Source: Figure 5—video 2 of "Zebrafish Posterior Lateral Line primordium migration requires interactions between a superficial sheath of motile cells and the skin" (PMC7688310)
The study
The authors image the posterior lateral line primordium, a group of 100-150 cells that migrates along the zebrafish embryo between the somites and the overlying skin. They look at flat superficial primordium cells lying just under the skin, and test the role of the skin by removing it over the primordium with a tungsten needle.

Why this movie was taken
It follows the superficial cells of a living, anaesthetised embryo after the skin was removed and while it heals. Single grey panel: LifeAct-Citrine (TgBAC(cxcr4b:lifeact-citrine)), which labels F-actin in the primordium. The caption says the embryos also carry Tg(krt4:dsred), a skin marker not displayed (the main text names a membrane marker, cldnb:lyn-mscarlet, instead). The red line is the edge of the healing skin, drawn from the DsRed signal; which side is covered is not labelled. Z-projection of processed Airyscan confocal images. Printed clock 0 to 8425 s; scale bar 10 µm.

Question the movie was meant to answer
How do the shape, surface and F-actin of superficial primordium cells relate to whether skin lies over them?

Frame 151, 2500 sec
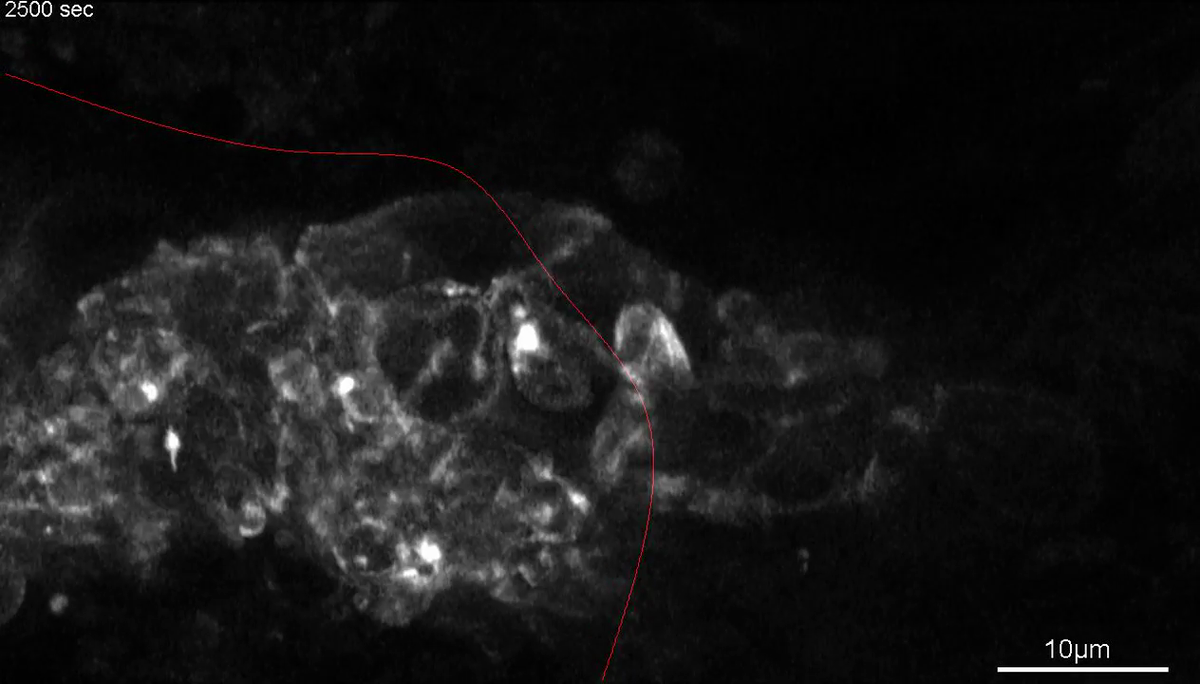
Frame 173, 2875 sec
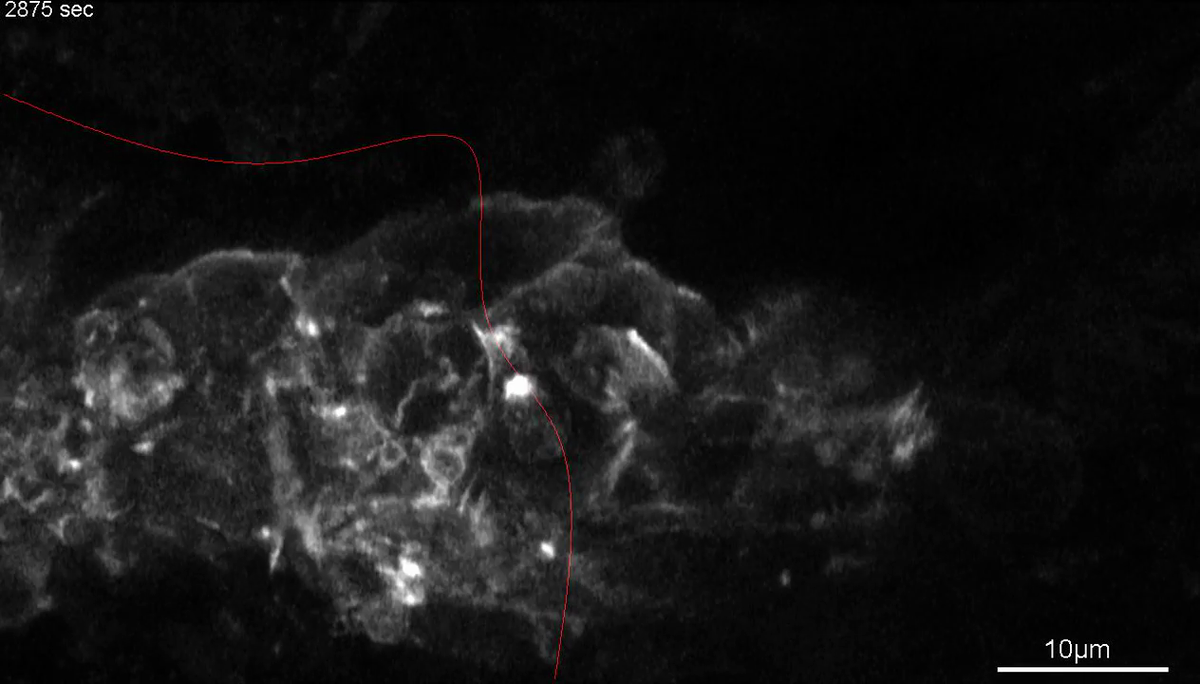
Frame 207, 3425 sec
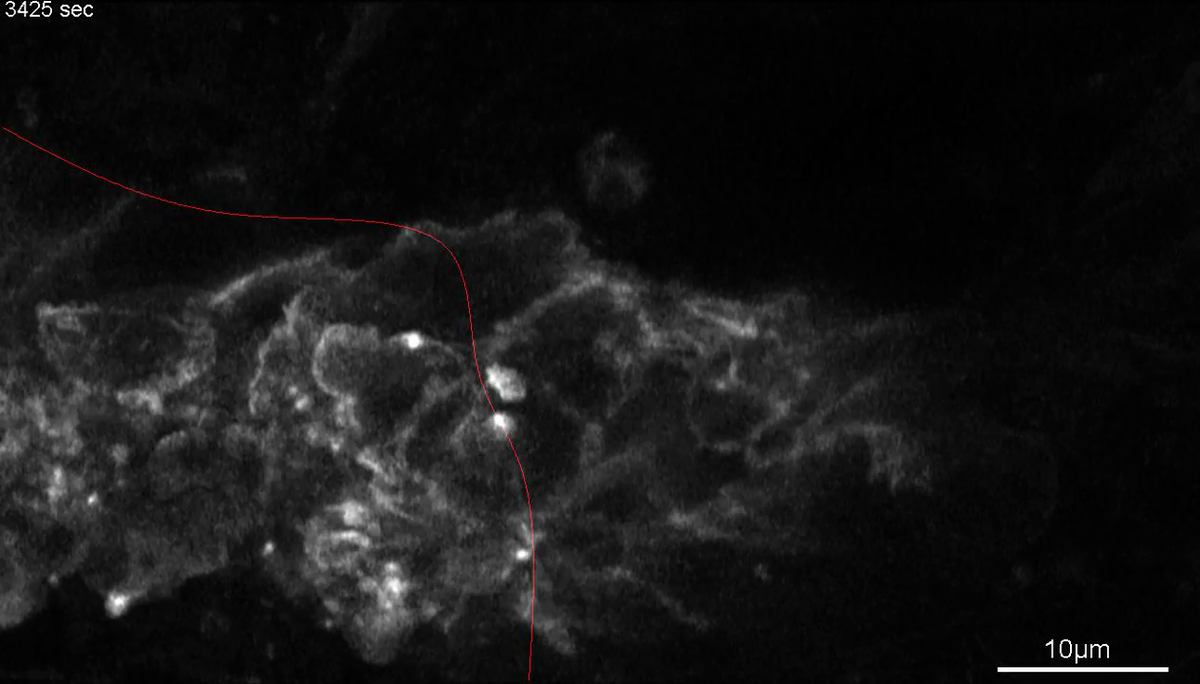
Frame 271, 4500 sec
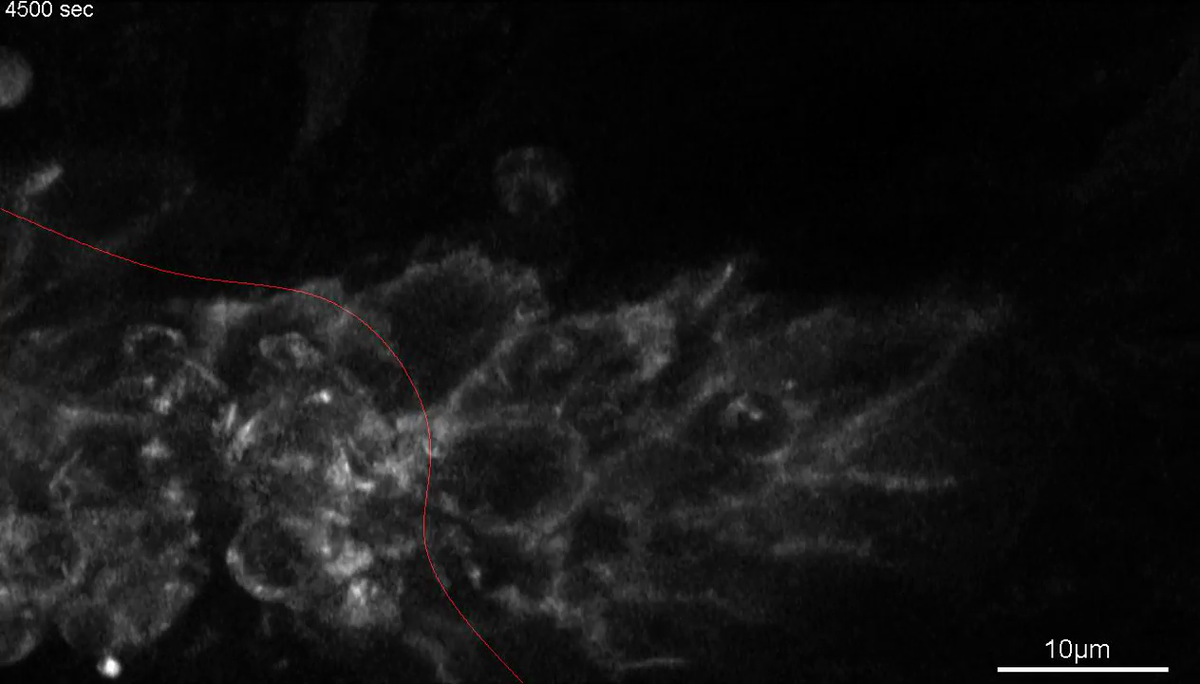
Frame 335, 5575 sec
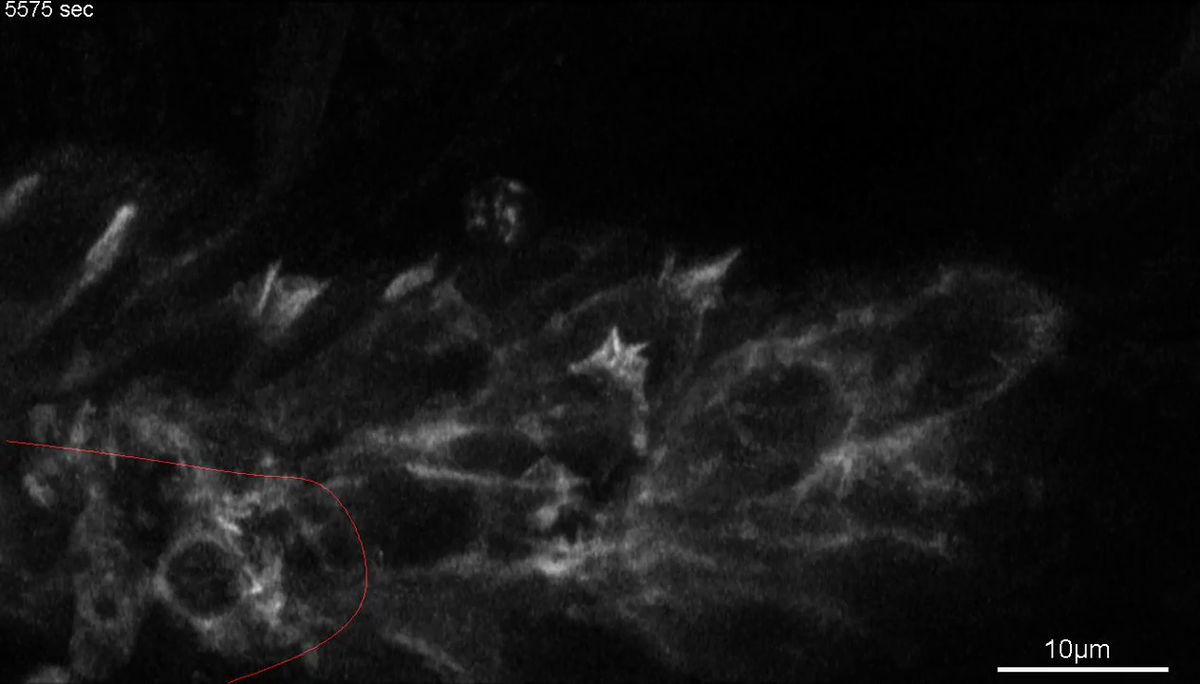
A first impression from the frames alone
A detached round body under the skin turns speckled and breaks into fragments. Seen: a faint sphere about 4 µm across is clear by 2400 s, separate from the primordium. It slips slowly backward, gains bright puncta by about 5050 to 5575 s, then becomes a loose cluster of specks by about 6025 to 6250 s. The specks persist to the end and hardly advance as the group migrates past. The notes use it only as a landmark. Established: zebrafish skin cells and macrophages can engulf cell debris, and the label comes from a cxcr4b-driven transgene. Inference: it may be a shed bleb, cell fragment or dying cell taken up and digested by skin or a phagocyte, which would give the healing skin a clearing role. A leukocyte expressing the transgene is an alternative.

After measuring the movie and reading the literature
A debris ball condenses beneath healing fish skin
One 4-micrometre ball of labelled cell material beside a healing zebrafish primordium condensed into specks over about an hour; in a sister movie one similar ball was swept along by the closing skin, but whether the skin eats or digests such balls was not tested.

Stated first: the tests this idea needs most, a 3D skin channel and a phagosome or acid marker, are not available, and one test I could run came out partly against it.

When skin is torn off the lateral line primordium, its surface cells bleb until skin returns. Beside the group the first reader saw a small sphere turn speckled. It is real: about 4.1-4.6 um across, arriving from out of focus at 2100-2400 s, with no traceable parent. From about 4900 s its label gathers into puncta; p99/median goes from about 2 to 4-5 while size holds and mean signal rises modestly. This happened in 1 of 2 isolated spheres noticed; the other stayed smooth until it left view. 'Breaks into fragments' overstates it: specks form within the outline. A similar arrangement is present at the end (correlation 0.50-0.56), but correlation dips to 0.26-0.35 between, and the specks are hidden at about 7000-7650 s. The body moves about 11 um in the direction of closure, roughly three times a background stripe, but falls steadily behind the skin edge.

Figure 4-video 1 offers one comparable event. A free lyn-GFP sphere, about 4.3 um, is reached by the DsRed edge, pushed sideways, and becomes a round DsRed-poor hole (1-10 inside, 48-100 around). It travels about 25 um while the primordium stays nearly level. At first it matches neighbouring skin (-54 and -54 px); later it lags (-20 against -37 and -39 px). So 1 of 1 body was swept along, but it was not locked to the skin patches measured. Engulfment and trapping beneath the sheet both fit. The line also labels periderm, so the body may be skin debris.

Spheres with membrane rims and LifeAct cores also sit beside a primordium under regrown skin. An isolated-sphere detector found them there and none in the intact panel; the intact views are few and short.

Best reading: one cell fragment held in or against healing skin, condensing as it degrades. Engulfment by skin and unaided decay beneath it are now about equally likely. A crawling leukocyte is unlikely. Origin, uptake and digestion are untested.

Figures 4, 5 and 6 do not mark such bodies, nor do the passages read. Zebrafish basal epidermal cells engulfing apoptotic bodies is published. What remains new is the setting alone. Decisive test: view the withheld DsRed stack in 3D and add an acidic-compartment marker.

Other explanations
Extracellular dying fragment trapped beneath the skin, condensing unaided: about 33%, nearly equal to engulfment. For: needs no phagocyte; the sister body's lag behind the skin favours it. Against: the deep round DsRed void, which does not decide.
Uptake by an unlabelled macrophage: about 8%. For: expected at wounds. Against: slow smooth motion, no excursions.
Transgene-expressing leukocyte: about 3%. Against: 4 um, round, no protrusions, ends as specks.
Fixed skin structure or autofluorescence: about 2%. Against: it appears, moves relative to the stripe and changes texture; no unlabelled control exists.
Focus change as whole cause: about 2%. For: it did arrive from out of focus. Against: size and mean stay steady as puncta double.

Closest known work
PMC6400930 (passages opened) is nearest: zebrafish basal epidermal stem cells engulf apoptotic bodies (mean 2.27 um; range 1-5 um). Same: zebrafish skin, bodies of this class. Differs: induced death of skin cells, larval epidermis, engulfment shown directly; no mechanical wound or primordium.
PMC13522565 (opening part read): early zebrafish surface epithelium engulfs and pushes apoptotic cells. Differs: blastula EVL, induced Bax cells.
PMC10110399 (abstract only): Langerhans cells engulf axon debris in adult epidermis.
The earlier paper on epidermal cells clearing axon debris was searched and not found.
Left as new: only the setting, one body condensing beside a re-covered primordium and one body swept by a closing skin sheet.

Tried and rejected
Backward tracing before 2100 s: no link to the primordium. First tracker strayed at frames 169-205, replaced by a disc fit. Scripts in checks returned nothing and are unused. First skin-flow match hit its search limit (-12) in early intervals and was redone with a wider search. Carried 'with the sheet' throughout: rejected, it lags after frame 44. Fate of the Fig 4 body after about frame 64: tracker jumps to the primordium. A DsRed cell breaking up near closure is a skin cell, not this kind of body. Claim that the bodies are absent under intact skin: kept only as not found in a few short views.

